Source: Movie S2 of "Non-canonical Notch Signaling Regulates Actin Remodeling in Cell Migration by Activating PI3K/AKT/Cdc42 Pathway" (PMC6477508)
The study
The authors treat two human triple-negative breast cancer cell lines, MDA-MB-468 and MDA-MB-231, with DAPT, a gamma secretase inhibitor that blocks Notch receptor cleavage, and study cell migration, the actin cytoskeleton and the signalling involved.

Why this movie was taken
It is the DAPT-treated MDA-MB-468 movie of a set of four (each line, untreated and treated); Movie S1 is its untreated counterpart. Single grey-level panel with no printed labels, clock or scale bar. It looks like transmitted light; no fluorescent marker is mentioned for the live imaging. Cells were on 35 mm dishes, moved to L15 medium 2 h before imaging at 37°C on an Andor spinning disk workstation. Images were taken every 15 min for 12 h, with 20 z-planes 4 µm apart; how the planes were combined is not stated. About 49 frames are distinct, the rest being repeats. The DAPT dose and time of addition for this movie are not stated (20 µM is used elsewhere in the paper). Pixel size is unknown.

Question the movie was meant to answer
How do the shape of the cell edge, its protrusions and the position of DAPT-treated cells behave over 12 h?

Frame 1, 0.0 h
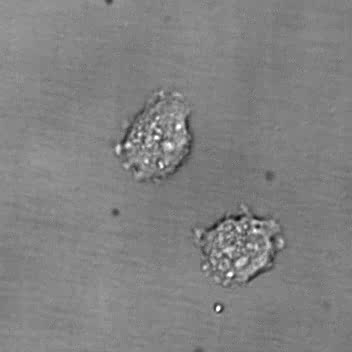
Two separate MDA-MB-468 cells, a human basal-type breast cancer line, sit on the dish without touching each other. A crawling cell of this kind normally polymerises actin at its edge to push out lamellipodia, filopodia or ruffles, anchors them through integrin adhesions, and pulls its body along with myosin II; cortical tension holds the remaining edge smooth, and blebs form where pressure detaches membrane from the cortex. Notch is usually activated by ligand on a neighbour, after which gamma secretase frees its intracellular domain to act on transcription. DAPT blocks that cleavage, and also that of other gamma secretase substrates such as CD44 and E-cadherin, so the movie asks how edge and position behave with the enzyme inhibited.

Both cells are attached but compact. One is pear-shaped, with a thin, ruffled margin at its narrow end, probably a lamella and a hint of polarity, and a small knob on its flank. The other is rounder, with short projections at several points and a bleb-like bulge on the side, so it has no obvious front. Refractile granules and vacuole-like bodies, probably endosomes, lysosomes or lipid droplets, crowd both. One frame cannot show whether these protrusions are growing, or whether DAPT caused them.

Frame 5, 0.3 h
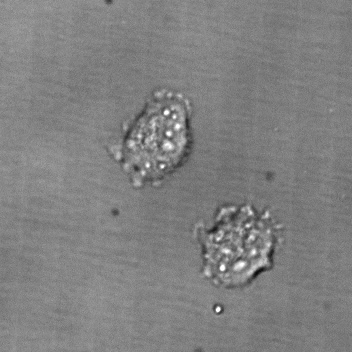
The edges of both cells are remodelling while their bodies stay put, so protrusion has not yet turned into crawling. In the rounder cell, the side toward its neighbour was a taut arc with one spike and now carries several lobed ruffles, probably from fresh actin assembly pushing out the membrane. Its flank bulge has gone, leaving short fine projections there, while the opposite margin has drawn into a concave arc ending in a sharp corner, as expected if cortical tension pulls between adhesions.

The pear-shaped cell's flank knob has spread into a small thin fan, and two rounded buds, possibly blebs, have appeared at its broad end. Its ruffled narrow tip has not advanced, which weakens the earlier hint of polarity. Granules have rearranged in both cells, through transport or a focus shift.

Blebs usually last only a minute or two, so 15 min sampling misses whole cycles. These cells alone cannot show what DAPT contributes.

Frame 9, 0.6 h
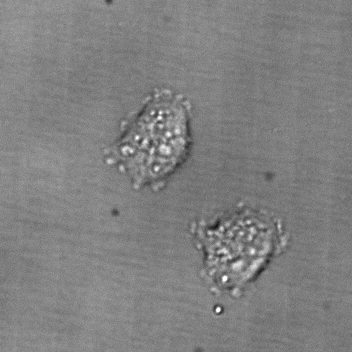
The rounder cell is shifting where it protrudes rather than building one lasting front. The lobed ruffles facing its neighbour have collapsed into a low, faint margin, while the spike at one shoulder has broadened into a small beaded fringe. The fine projections on the opposite shoulder have become a curved, thin fan. Two rounded buds have emerged at the far end, and the concave arc has straightened as its sharp corner disappeared, probably because an adhesion there let go. Ruffles that fold back without gaining ground usually lack firm integrin anchorage.

The pear-shaped cell holds its place, with its narrow tip still ruffled and one long side still smooth and taut. Its flank fan reaches slightly further out, and the nearby body edge bulges with it, a modest local spread. Buds remain at its broad end; persistence makes single short-lived blebs less likely, though repeated blebbing or small ruffles would fit.

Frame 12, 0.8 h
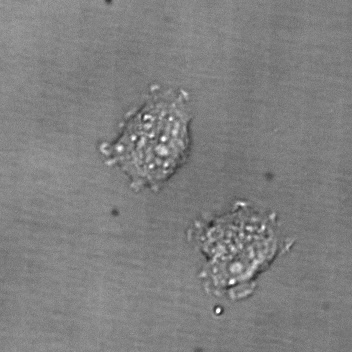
The rounder cell keeps redirecting its protrusions. At its far end, the two buds have given way to a flat, looped flap just beyond the body; such a broad sheet fits an actin-driven ruffle better than paired blebs. The fan on one shoulder has shrunk to a tapered spike, probably where the sheet withdrew around a remaining attachment, while a bright ridge on the side facing its neighbour suggests that the margin there is folding up. The opposite flank has pinched into a notch between two fringed lobes, consistent with local actomyosin contraction, though protrusion on either side would also deepen it.

The pear-shaped cell's flank fan has become a rounded, ring-like knob, either a bleb or a curled ruffle. Its narrow tip now bears two separate tufts, while its long side stays smooth. Neither body has clearly moved, so within one 15 min interval protrusion and withdrawal are still offsetting each other.

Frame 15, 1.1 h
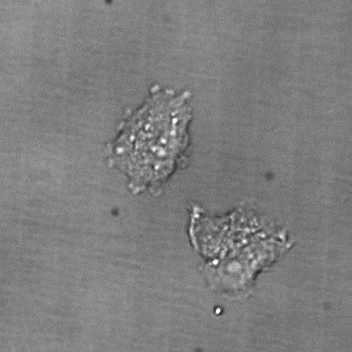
The rounder cell has converted scattered ruffles into broad, thin, anchored cytoplasm, its first real change of shape. Granular cytoplasm has filled the shoulder nearest its neighbour, where only loose lobes stood before, and drawn it into a pointed horn. A bright, smooth ridge runs down the flank from the horn, probably a folded or thickened margin under tension. The edge between horn and crest has become a concave arc, as expected if actomyosin pulls between adhesions. On the opposite shoulder, the body has widened toward the former spike, which supports the idea that an attachment remained there. The looped flap at the far end has given way to a faint, flatter margin, consistent with a spreading lamella. The pale round body inside, possibly a nucleolus, has barely moved, so this is spreading in several directions rather than crawling.

The pear-shaped cell has withdrawn its ring-like flank knob, and a faint rounded bud now interrupts its formerly smooth long side; protrusion there remains small and local.

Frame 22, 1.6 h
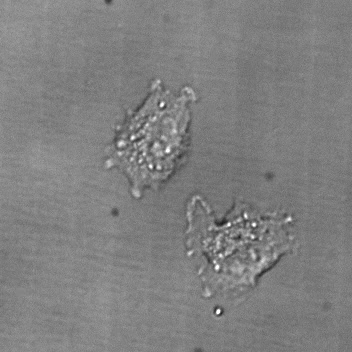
The rounder cell is sorting its contents into a granular body and a thin, organelle-poor lamella. Granules that filled the shoulder nearest its neighbour have drawn back, while the outer edge held its place and the horn tip crept slightly outward. What remains is a flat finger with a thickened rim, separated from the crest by a deep notch. Its holding edge supports anchorage there; behind it, actomyosin contraction or a dense actin meshwork probably keeps organelles out. The opposite shoulder first extended its spike, then replaced it with a broader, fringed margin, beside a long edge now straight and taut. The far-end lamella has thinned and dimmed, with a small knob at one corner. The body has barely shifted.

The pear-shaped cell is becoming angular. Its tufts and buds have resolved into a few knobbed or curled corners joined by straighter or concave edges, suggesting attachment at the corners and tension between them. The bud on its long side has gone, and no front dominates.

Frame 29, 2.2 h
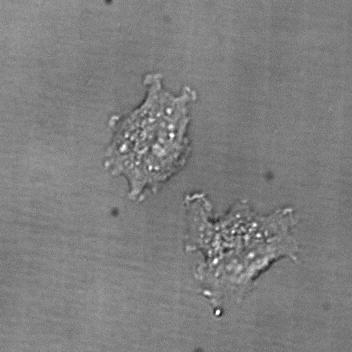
Both cells are now held at several corners and pulled in between them, a star-like shape that suggests adhesion in many directions with no winning front. The pear-shaped cell has pushed its narrow tip out into an arm with a flared, ruffled end. A second corner has drawn into a tapered foot, a curled knob has appeared on the flank, and the margins between these corners have become concave, as expected if actomyosin pulls between attachments.

In the rounder cell, the finger's pointed tip has become blunt and ruffled. Granules first withdrew further from it, then partly returned to its base, so their exclusion is reversible. The opposite shoulder has opened into a thin fan between two sharp corners, beside a long edge now bowed inward. At the far end, a fine process reaches a stationary particle, probably by filopodial extension, though a retraction fibre is possible. Neither body has travelled appreciably.

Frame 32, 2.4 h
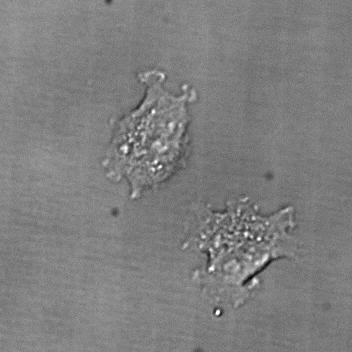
The rounder cell is giving up its raised finger and spreading thinly at the far end, so protrusion has switched sides again without carrying the body along. The finger's thick, ruffled rim has vanished within one interval, leaving at most a faint margin. The cell either withdrew it or flattened it into a very thin sheet, and transmitted light cannot decide which. Granules now lie closer to the new concave edge at its base. At the far end, a broad, faint lamella fans out past the nucleus-side cytoplasm, probably by branched actin growth, with a small ruffle where it meets the long edge. That edge has become straighter and sharper, consistent with a contractile actin bundle. The process to the particle has gone and the particle has not moved, so that contact was brief and exerted no visible pull.

The pear-shaped cell keeps its corners: its arm's tip has widened into a curled, hammer-like ruffle, its foot has narrowed, and its flank knob has been withdrawn.

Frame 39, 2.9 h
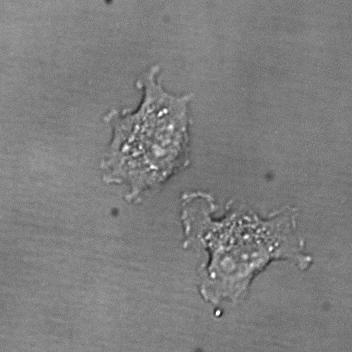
The rounder cell is protruding at opposite shoulders at once, so it is being stretched rather than led. Beside its neighbour, a broad lobe has regained a thick rim, probably an actin ruffle. Granules that first entered the base of this lobe have drawn back, leaving a thin lamella. The lobe returned quickly where the finger had faded, and its lower corner stayed put, which favours a thin sheet having survived there over full withdrawal, though rapid regrowth remains possible. Its rim is already breaking into segments, and it still does not touch the neighbour.

The opposite shoulder first split into two prongs, then filled into a faint sheet bearing a longer, flared foot. The far-end lamella has narrowed, and the long edge has bent inward and lost its sharp ridge, consistent with redistributed tension. The probable nucleolus has barely moved.

The pear-shaped cell's hammer-like ruffle has collapsed into slender prongs, while a process has extended from its flank beside deeper concave edges. No front dominates.

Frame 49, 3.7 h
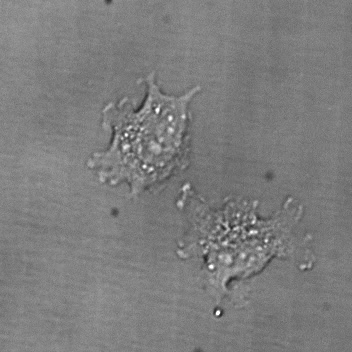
The rounder cell has spread thin cytoplasm toward its neighbour while thinning at the opposite end, the first hint of a directional bias, though still far from sustained crawling. The lobe's thick rim faded to a faint sheet, narrowed to a spike reaching toward the neighbour, then regained knobbed ruffles at its tip. Next to it, the crest pushed out an arched ruffle; granules then moved outward and filled the deep notch, probably because local tension relaxed and cytoplasm followed the spreading edge. At the far end, thick cytoplasm pulled back into a tapered tail, leaving only a faint lamella; the probable nucleolus moved slightly the same way. The opposite shoulder still ruffles, so protrusion remains divided. A narrow gap still separates the cells, with no clear contact.

The pear-shaped cell stays put. Its outer flank has merged short processes into a lobed fan, one corner has drawn out into a spike, and its knobbed foot has shrunk, consistent with protrusion moving between anchored corners.

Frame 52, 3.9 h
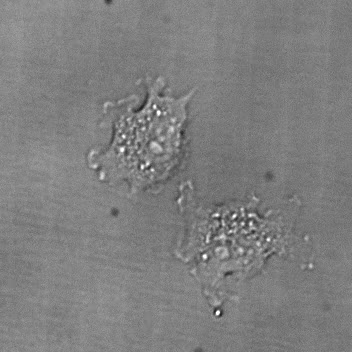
The rounder cell is flattening and spreading at both ends, which weakens the directional bias suggested at 3.7 h. Beside its neighbour, two formerly separate ruffles are now linked by a faint, nearly straight margin, so thin lamella probably filled the bay between them, although an existing sheet may simply have become visible. The knobbed tip has opened into a looped rim but still stops short of the neighbour. At the far end, the tapered tail and its sharp concave edge have given way to broad, thin cytoplasm with a lobed ruffle beside the unmoved particle. Local loss of contractile tension followed by actin-driven spreading would explain this. Ruffles on the opposite shoulder have shrunk. The probable nucleolus has edged slightly further toward the neighbour, but the cell has not crawled away.

The pear-shaped cell has thinned its flank fan to a curled rim, joined separate ruffles into a longer margin across a concave edge, and split its arm's tip into rounded lobes. Its probable nucleolus stays put.

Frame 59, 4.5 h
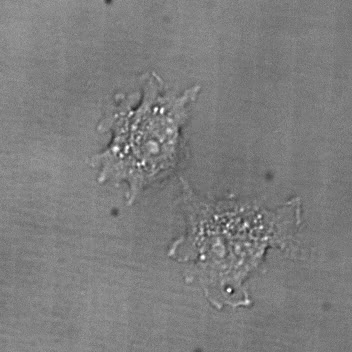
The rounder cell has probably captured the particle at its far end and is carrying it inward. The particle sat almost still for hours, even when a fine process touched it at 2.2 h. It has now moved toward the body in two successive steps, the second larger and oblique, which together cover about a third of the cell's initial diameter, while a broad, angular lamella spreads around it and past it. Opposite movements of rim and cargo fit actin-driven extension at the edge with rearward actin flow beneath an attached particle, although two steps cannot establish a steady flow. Whether it lies on the membrane or has been engulfed cannot be told, and passive loosening is less likely.

Toward the neighbour, the looped ruffle first came up against the pear-shaped cell's margin, then collapsed into a fine strand whose tip meets or nearly meets it, so a first contact is possible. The straight margin beside it has become concave, with a curled flap at its lower corner. The probable nucleolus has edged slightly further the same way.

The pear-shaped cell has thickened one spike into an arm, extended another foot and lost its ring-like knob. Neither body has travelled appreciably.

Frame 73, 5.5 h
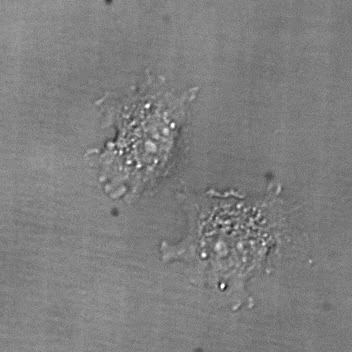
The rounder cell has let its reach toward its neighbour lapse. Its fine strand thickened and shortened into a stout process with a flared tip against or very near the pear-shaped cell, then thinned and faded within about half an hour. No lasting junction is visible, so any touch was brief. Nearby, the cell drew in a deep concave edge and turned the flap at its lower corner into a flared foot, while a long, wavy ruffle rose along the crest, probably new actin assembly lifting off the dish.

The particle's inward transport has mostly stalled, and it now shifts mainly sideways along the cell's edge. When the surrounding lamella withdrew or thinned, the particle was left at the visible edge, which favours surface attachment over engulfment; small ruffles later reappeared beyond it.

The pear-shaped cell has softened its star shape: thin cytoplasm and curled ruffles now fill between its feet, probably as local tension eased, though one arm persists. Both probable nucleoli barely moved.

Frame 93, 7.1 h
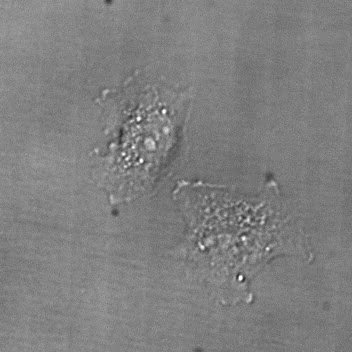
The rounder cell has broadened into a flat, many-cornered sheet, again without choosing a front. Its wavy crest ruffle broke up and shifted toward the neighbour-facing shoulder, faded to a faint margin, then returned as a straight, thick ridge ending in a hooked corner. The ruffle probably formed anew along a surviving lamella. The flared foot below lasted more than an hour before flattening or withdrawing. The opposite shoulder looped, collapsed and re-extended as thin cytoplasm ending in a flared tip above a taut concave edge. A narrow gap to the neighbour remains.

The particle crept inward, then reversed sideways along the far end, so the simple rearward-flow account at 4.5 h was too neat; local cortical movements probably drag it about.

The pear-shaped cell spread a thick-rimmed lamella at its broad end, which thinned into a pointed corner. Its persistent arm has faded into a long, straight edge, consistent with tension between attachments. Its probable nucleolus stays put; the rounder cell's appears slightly nearer its neighbour.

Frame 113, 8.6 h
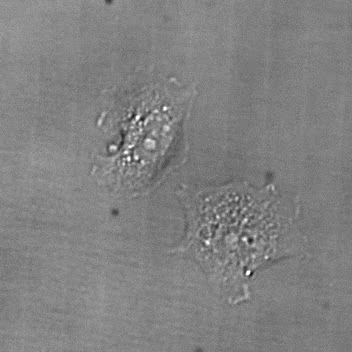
The rounder cell keeps ruffling and pulling at the same few sites, so its edge is busy while its outline is largely conserved. The ridge facing its neighbour faded, returned within half an hour along the same line, then flattened into a smooth arch. At the far end, a thick-rimmed loop rose and collapsed, and later a smaller flap took its place. Below the neighbour-facing corner, a flared foot came and went with its tip repeatedly at the same spot, probably at a lasting adhesion; a focus shift could exaggerate its fading. The concave arc above it deepened, consistent with contraction between attachments.

The long edge by the particle briefly thickened into a taut cord. As it thinned, the particle stepped inward, then stopped, supporting dragging by local edge movements over steady flow.

The pear-shaped cell lost its pointed corner, made its flank notch more distinct around a knob, and shows a clearer thin lamella toward its neighbour. Its probable nucleolus stays fixed, and the gap remains.

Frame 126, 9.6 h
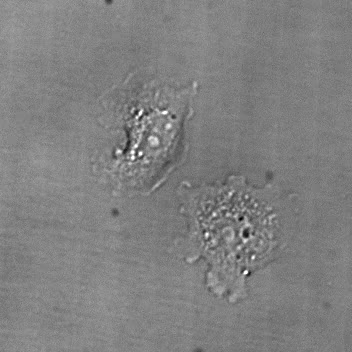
The rounder cell is trading taut corners for lobed, ruffling edges, so tension between its attachments has probably fallen locally. The corner facing its neighbour swelled into a thick ruffle that lasted at least 15 min, then shrank to a small hook without bridging the gap. Meanwhile the flared foot returned to its old site, faded, and left a blunt knob nearer the body. The adhesion may have released, but faint structure remains near the old tip, so a sheet too thin to give contrast could still hold there. The lower part of the concave arc gave way to a scalloped margin, as expected if tension fell, and the long edge by the particle lost its outer corner. At the far end, a flap spread, nearly vanished, then regrew as a granular, ruffled lobe; the particle only wobbled. Dark vacuole-like bodies near the nucleus look larger and more numerous, though a focus shift could explain this.

The pear-shaped cell lengthened and deepened its flank notch, drew the knob inward and raised straight ridges on two margins. Its probable nucleolus edged away from the notch, consistent with local contraction, but neither cell has crawled appreciably.

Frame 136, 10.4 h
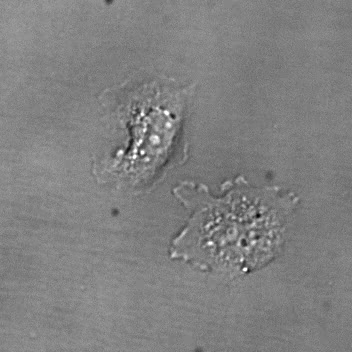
The rounder cell has withdrawn its far-end lobe and is spreading toward and alongside its neighbour, another switch of protruding site. The granular lobe shrank to a thin process with a knobbed tip, then disappeared within about half an hour. Meanwhile the neighbour-facing hook thickened into a crescent ruffle, which opened into a broad lobe with a segmented rim, as expected if actin assembly first lifted the margin and the sheet then flattened. A narrow gap remains.

Below it, a knob appeared beyond the visible body edge, close to the former foot's tip, and the space behind filled out into a clear, organelle-poor lamella ending in a sharp corner beside a taut edge. A very thin sheet or a lasting adhesion has therefore probably survived at this site. The probable nucleolus and particle hardly moved, so this redistribution is not yet crawling. One dark vacuole-like body shifted outward, and the darkest ones remain distinct.

The pear-shaped cell flattened its neighbour-facing ridge and stayed in position, but its notch lengthened into a concave edge while the thick body beside it narrowed slightly, which fits continued local contraction.

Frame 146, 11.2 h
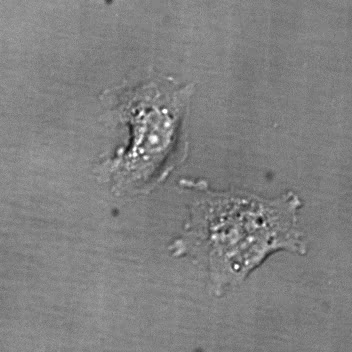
The rounder cell is again stretched between several corners, its short-lived protrusions still returning to the same sites. Its neighbour-facing lobe collapsed into prongs, reopened as a crescent, then thickened into a short bar. The deep notch beside it gave way to a faint straight margin, probably as thin lamella filled in. The sharp corner below faded within half an hour, but a lobed ruffle now rises there, well beyond the visible granular cytoplasm, which further favours a surviving thin sheet.

At the far end, a looped ruffle appeared beyond the particle and was followed by a tapered foot. The opposite shoulder extended prongs, while the long edge between them bowed into a taut arc, consistent with actomyosin contraction. The particle slipped mainly sideways along the far end; engulfment remains undecided. Distinct dark vacuole-like bodies roughly doubled in number, from about four to eight, and now lie scattered through the granular cytoplasm. Swelling of endosomes or lysosomes is possible, but contrast also rose in the neighbour, so a focus shift may contribute. The probable nucleolus stayed put.

The pear-shaped cell raised its neighbour-facing ridge again and kept its long, concave notch. A narrow gap persists, and neither cell has crawled.

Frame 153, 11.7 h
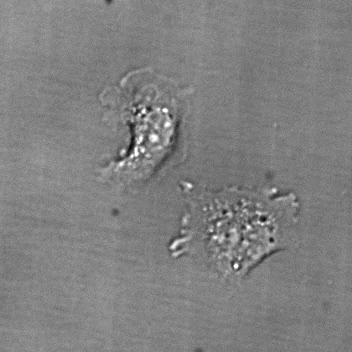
The rounder cell now shows that its outlying ruffles belong to one continuous thin sheet. At 11.5 h the lobed ruffle facing away from the crest became a triangular foot, visibly joined to the body and linked to the neighbour-facing corner by a concave edge. The foot's margin then folded into two parallel ridges, and the neighbour-facing bar flattened to a faint point before thickening into a knob, probably repeated actin ruffling over surviving adhesions. The opposite shoulder lost its prongs, then raised a new ridge, while the far-end foot withdrew or thinned. The particle barely moved.

The pear-shaped cell has raised a broad, arched ruffle and looped lobes at the end away from its neighbour, while its neighbour-facing ridge flattened. Its notch has extended toward the broad end, so the thick cytoplasm is becoming a crescent around the probable nucleolus, which stayed put. Sustained contraction along that flank would explain this.

Near the end of recording, both edges remain active without net crawling. Whether DAPT causes that imbalance requires the untreated comparison.

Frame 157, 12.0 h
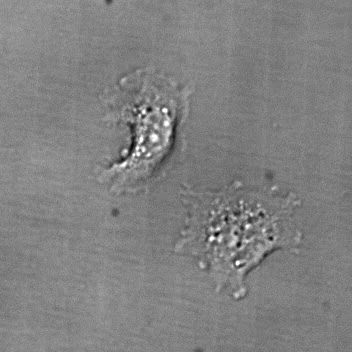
The rounder cell has flattened most of its thick ruffles within one interval and put out a new foot at the far end, past the particle. The neighbour-facing knob has become a faint forked fringe, and the paired ridges have sunk to a low margin just inside their former position, probably as folded membrane settled back into the thin sheet. Similar fading in both cells means a focus shift may contribute. The foot ends in a lobed knob, either a small ruffle or blebs, near where one withdrew or thinned at 11.7 h, which fits a surviving attachment there. The opposite shoulder's ridge has broken into fine tufts, while the long edge stays taut and the particle nearly still. Dark vacuole-like bodies stay numerous.

The pear-shaped cell's arched ruffle has shrunk to a curl, and a thin ruffled margin is clearer below its notch. That notch now runs along most of one side, leaving the thick, granular cytoplasm as a crescent with strongly outlined edges inside a thin margin, while its probable nucleolus has not moved. Continued contraction of the body over an attached thin sheet would explain this.

Over 12 h both cells remodelled their edges constantly without lasting polarity or appreciable crawling. Two treated cells cannot show that DAPT is the cause.

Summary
A crawling cell pushes its edge out by actin polymerisation, anchors it through adhesions and pulls its body forward by myosin contraction. These two DAPT-treated MDA-MB-468 cells showed protrusion, apparent anchorage and tension, inferred from shape alone, but little forward movement. Both began compact (0.0 h). By 1.6–2.2 h they had become angular, with ruffled corners joined by concave edges. The rounder cell repeatedly switched its protruding side, and by 3.9 h it was flattening at both ends. It probably captured a particle between 3.9 and 4.5 h; a strand met or nearly met its neighbour at 4.5–5.2 h, without a lasting junction. By 7.1–8.6 h both cells were broad, with thin margins around granular bodies. Ruffles then rose and flattened at recurring sites. From 8.6 h the pear-shaped cell's flank notch more than doubled in length, so that by 12.0 h its thick cytoplasm formed a crescent inside a faint lamella. The rounder cell still protruded at several corners and had gained dark vacuole-like bodies after 9.4 h, although focus may have contributed.

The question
The movie mostly answers it. Cell shape changed from compact (0.0 h) to angular (1.6 h), then to widely spread (8.6 and 12.0 h). Protrusions were mainly ruffles, thin lamellae and spikes, with some possible blebs; most changed within one or two intervals and none became a lasting front. Both cells stayed in place: the rounder cell's probable nucleolus drifted toward its neighbour by about 0.3 of its initial diameter, most of it by 5 h, and the pear-shaped cell's shifted by about 0.2. In the paper's untreated movie, the single MDA-MB-468 cell kept a ruffling front and a long tail from about 2.7 to 8 h, and its outline centre moved about one cell diameter by 6 h before advance slowed. Measured the same way, the treated cells moved about a quarter of a diameter or less over the whole movie. That contrast fits weaker polarity and migration under DAPT, but it rests on one untreated and two treated cells that started from different shapes, so it cannot prove cause. The 15 min sampling misses fast cycles, and focus affects which thin margins are visible.

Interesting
The rounder cell repeatedly ruffled at the same corners, even after they appeared to fade (7.1–11.7 h). Surviving thin sheets and adhesions may mark these sites; I am moderately confident. Imaging labelled paxillin and membrane every few seconds, preferably by TIRF, would test this.

The rounder cell moved the particle inward after 3.9 h, then stepwise and sideways. Capture is likely, but whether it was engulfed is unclear. Coated beads with an outside-only stain would separate surface attachment from uptake, and actin imaging would test whether edge movements drag it.

The pear-shaped cell kept a concave flank from about 3.7 h and deepened it steadily from 8.6 to 12.0 h, while its body at the nucleolus narrowed by about a quarter and became crescent-shaped. This could be sustained local contraction or the start of a rear opposite a wide front, although no crawling followed. The shape is clear but its meaning is uncertain. Longer imaging with a myosin II reporter, followed by local or acute myosin inhibition, would test both ideas, with untreated cells alongside.

